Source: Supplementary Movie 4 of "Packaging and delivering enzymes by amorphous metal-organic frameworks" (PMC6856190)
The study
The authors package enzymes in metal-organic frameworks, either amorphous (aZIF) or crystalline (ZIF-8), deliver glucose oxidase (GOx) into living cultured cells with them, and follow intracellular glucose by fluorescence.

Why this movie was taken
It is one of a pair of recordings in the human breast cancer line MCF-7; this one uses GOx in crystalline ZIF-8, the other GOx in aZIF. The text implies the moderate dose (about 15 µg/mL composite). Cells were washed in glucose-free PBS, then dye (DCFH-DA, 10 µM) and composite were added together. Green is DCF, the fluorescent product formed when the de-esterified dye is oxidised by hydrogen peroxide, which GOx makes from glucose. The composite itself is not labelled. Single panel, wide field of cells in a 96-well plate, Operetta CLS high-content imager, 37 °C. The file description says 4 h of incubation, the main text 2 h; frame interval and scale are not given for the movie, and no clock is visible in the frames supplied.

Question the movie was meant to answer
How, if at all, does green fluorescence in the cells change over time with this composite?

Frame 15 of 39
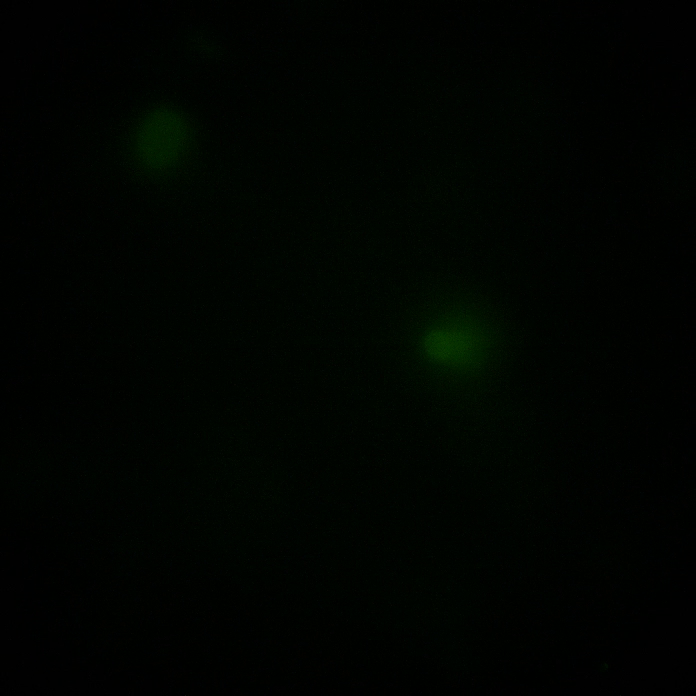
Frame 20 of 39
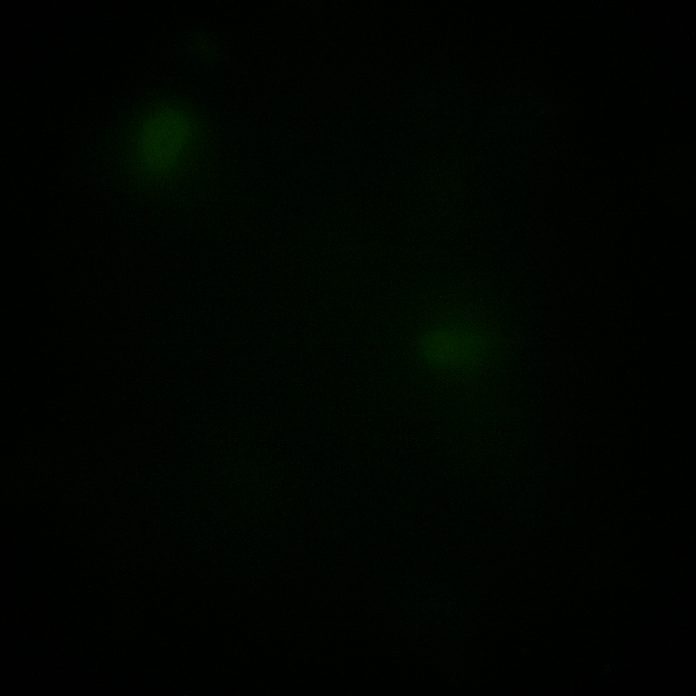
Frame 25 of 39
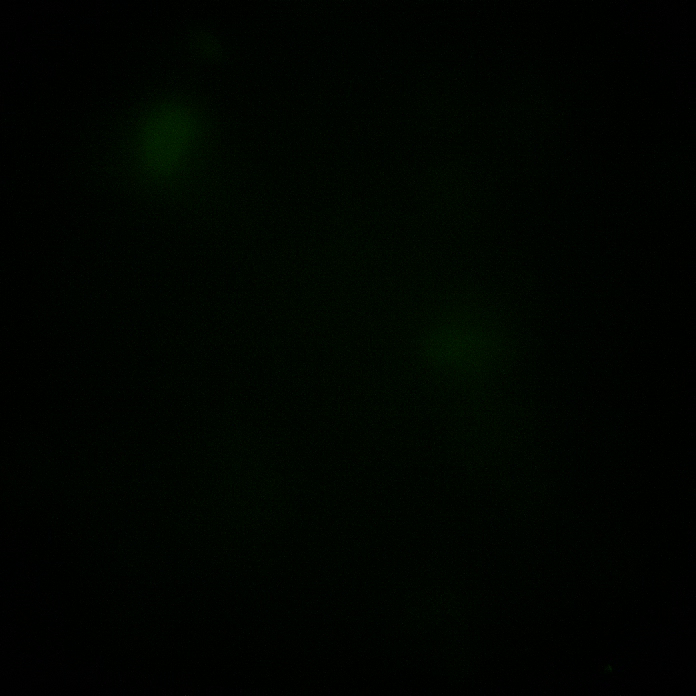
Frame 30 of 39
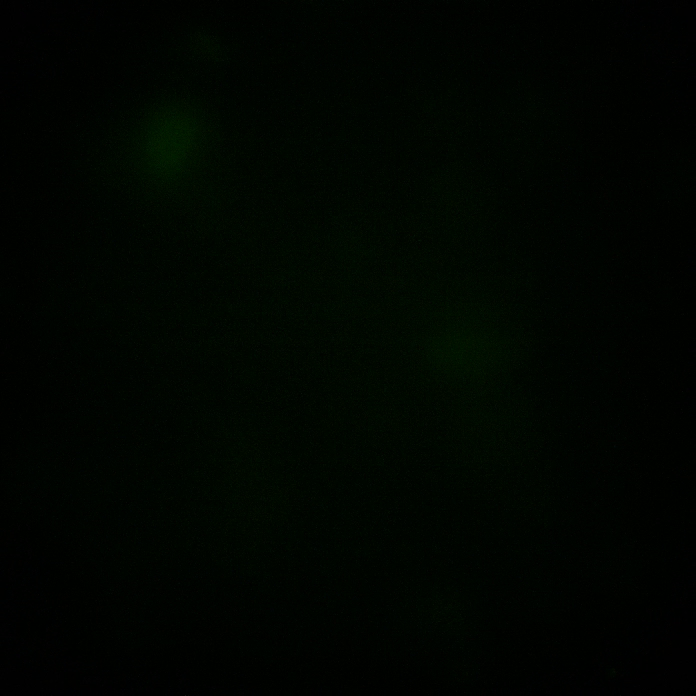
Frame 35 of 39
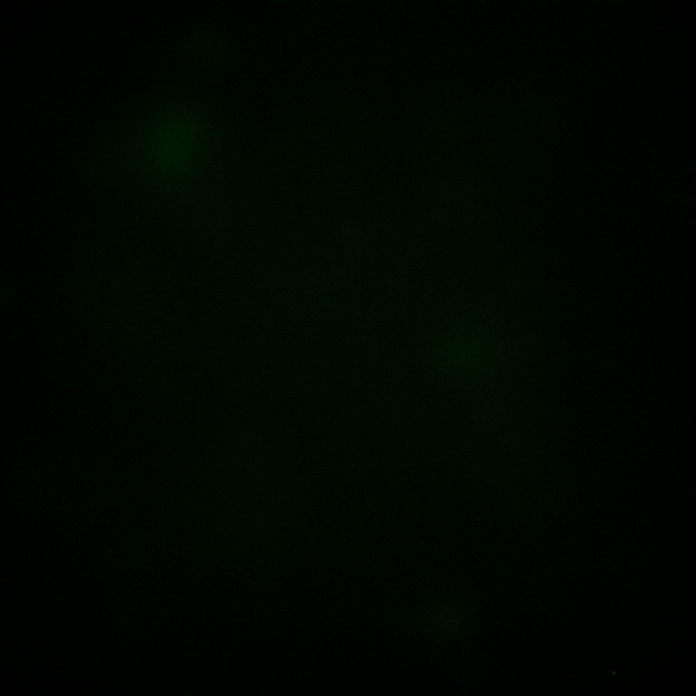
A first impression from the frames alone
The medium keeps brightening, fastest late, after almost all dye-filled cells have emptied. Frames: the medium is dark until frame 4, brightens during the cell collapse, and continues to the end, with a faster rise after about frame 28 although only two fading cells remain. Inference: release from cells can explain the first phase but not easily the second. A source outside cells is likely: GOx in or freed from ZIF-8, light-driven or spontaneous oxidation of hydrolysed probe, or esterases and haem or iron spilled from lysed cells. In the last case cell death would itself create an extracellular peroxide sensor. A whole-well reading would count this as signal.

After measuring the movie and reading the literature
Liquid around emptied cells keeps turning greener
After nearly all the cells have lost their green dye, the surrounding liquid keeps getting slowly greener; the same haze appears in both other cell movies and is stronger in one where cells stay visible while fading, so the most likely reading is the known build-up of this dye outside cells, although no control separates the possible sources.

The tests that would identify the cause, cell-free wells, enzyme-free ZIF-8, catalase and an illumination control, are not in this paper's movies. What follows establishes the rise, not its chemistry.

MCF-7 cells given GOx in crystalline ZIF-8 light up and lose nearly all their dye by about frame 11. The liquid between them keeps brightening. Central cell-free pixels go from about 1 code to 5.0 at frame 15 and 10.8 at frame 38, with a pause over 20-28. All 281 of 281 cell-free blocks rise over 15-38 and over 28-38. The gain is proportional to local level while the two residual cells dim, so offset drift or a brighter lamp is unlikely.

"Fastest late" is weaker. Display-code slopes double, but the dark end appears non-linear; code-matched and logarithmic slopes shrink the difference, and the published multi-field curve shows no late acceleration.

The two residual cells lose 0.24 frame-mean code between frames 11 and 38 while the medium gains 3.7. They cannot supply the late rise. That supports the reader's suspicion of another source, but only for cells visible in one field; dye from out-of-focus cells or elsewhere in the well remains possible.

The haze repeats in 2 of 2 other cell movies. In the GOx-aZIF pair 236 of 236 blocks rise, already over frames 1-11 while cells are brightening, and haze ends about ten times higher in display codes. Cells there stay visible, yet lose about 77% of their signal, and most haze accumulates during that loss, so release is not excluded. In the L02/HepG2 movie distant gaps brighten from 12.4 to 21.7 over frames 201-301 while the bright cores dim, against pure glare.

The paper plots a renewed ZIF-8 rise and shows haze in aZIF panels of Fig. 3b and 3d, without comment; the ZIF-8 panels stop at 120 min. Its lysate blank rises without GOx, although CALB had been added. Quantification tracks cells and subtracts an enzyme-free control, so the whole-well concern does not apply as stated; enzyme-dependent haze inside tracked objects might still matter, which is inference.

The nearest opened paper, PMC8147027, already describes DCF forming in medium and leaving cells, and advises cell-free subtraction. What remains new is one time course with GOx-ZIF-8. A sensor created by cell emptying is allowed but not favoured (7%).

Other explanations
(a) Dye arriving from other cells in the well or out of focus: 35% as main late source, counted inside the 70%; for: 96-well plate, about 50,000 cells seeded, cell dimming coincides with haze in movie 3; against: own field emptied by about frame 11. (b) Photo-oxidation by imaging light: 10%; known; 10 ms at 10% power, same nominal settings for a pair whose late haze differs about ten-fold in codes. (c) Lamp, offset or focus drift as whole cause: 5-8%; the gain is not additive, residual cells dim, step correlation with movie 3 is 0.03; may explain the dip at 20-23. (d) Display/codec non-linearity: about 60% likely to contribute to the apparent late acceleration; not the cause of the rise. (e) Lysed-cell esterase, haem or iron making a new sensor: 8% as main late source; allowed by timing, not tested; in movie 3 haze is already rising over frames 1-11 (236/236 blocks) while cells brighten, which argues that emptying is not required for onset, but haze near cells may include glare. (f) Out-of-focus debris: contributes patches (9 objects at frame 38), but all 281 cell-free blocks rise.

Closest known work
Nearest: PMC8147027 (opened): DCFH2-DA in HepG2/HepaRG; DCF forms in incubation medium, leaves cells (about 50% in 20 min) and enters cells; cell-free subtraction advised. Same: extracellular DCF from bath probe and from cells. Differs: no GOx, MOF or cell emptying. PMC9329753 (opened): cell-free DCF formation depends on medium, pH, serum, additives; differs: respiratory-chain inhibitors. PMC4183549 (opened): light-driven oxidation of DCFH2/DCFH2-DA, mainly with melatonin. PMC6856190 (source, opened): plots a renewed ZIF-8 rise and shows aZIF haze without comment. PMC8220500 and PMC9691132 (listing only, not opened): acellular DCFH assay artefacts. Left as new: only the time course, medium still brightening after cells emptied under GOx-ZIF-8, in one movie.

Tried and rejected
Additive offset: rejected, gain proportional to local level. Lamp drift: not supported. True doubling of rate: not established (Fig. 3a). Remaining visible cells as sufficient source: rejected by budget, 0.24 lost against 3.7 gained. My earlier cell-excess figure (1.05 to 1.14) includes a floor from uneven haze and is replaced by this local budget. Glare as whole explanation of haze in movies 3 and 5: rejected for the late part by distance test; early part not separated. Whole-well inflation of the authors' curve: not as stated, they track cell objects. My earlier use of movie 3 as haze without cell loss was too wide: its cells stay visible but lose about 77% of signal. Searches for released esterase or cytochrome c as extracellular DCFH oxidant: no direct match.

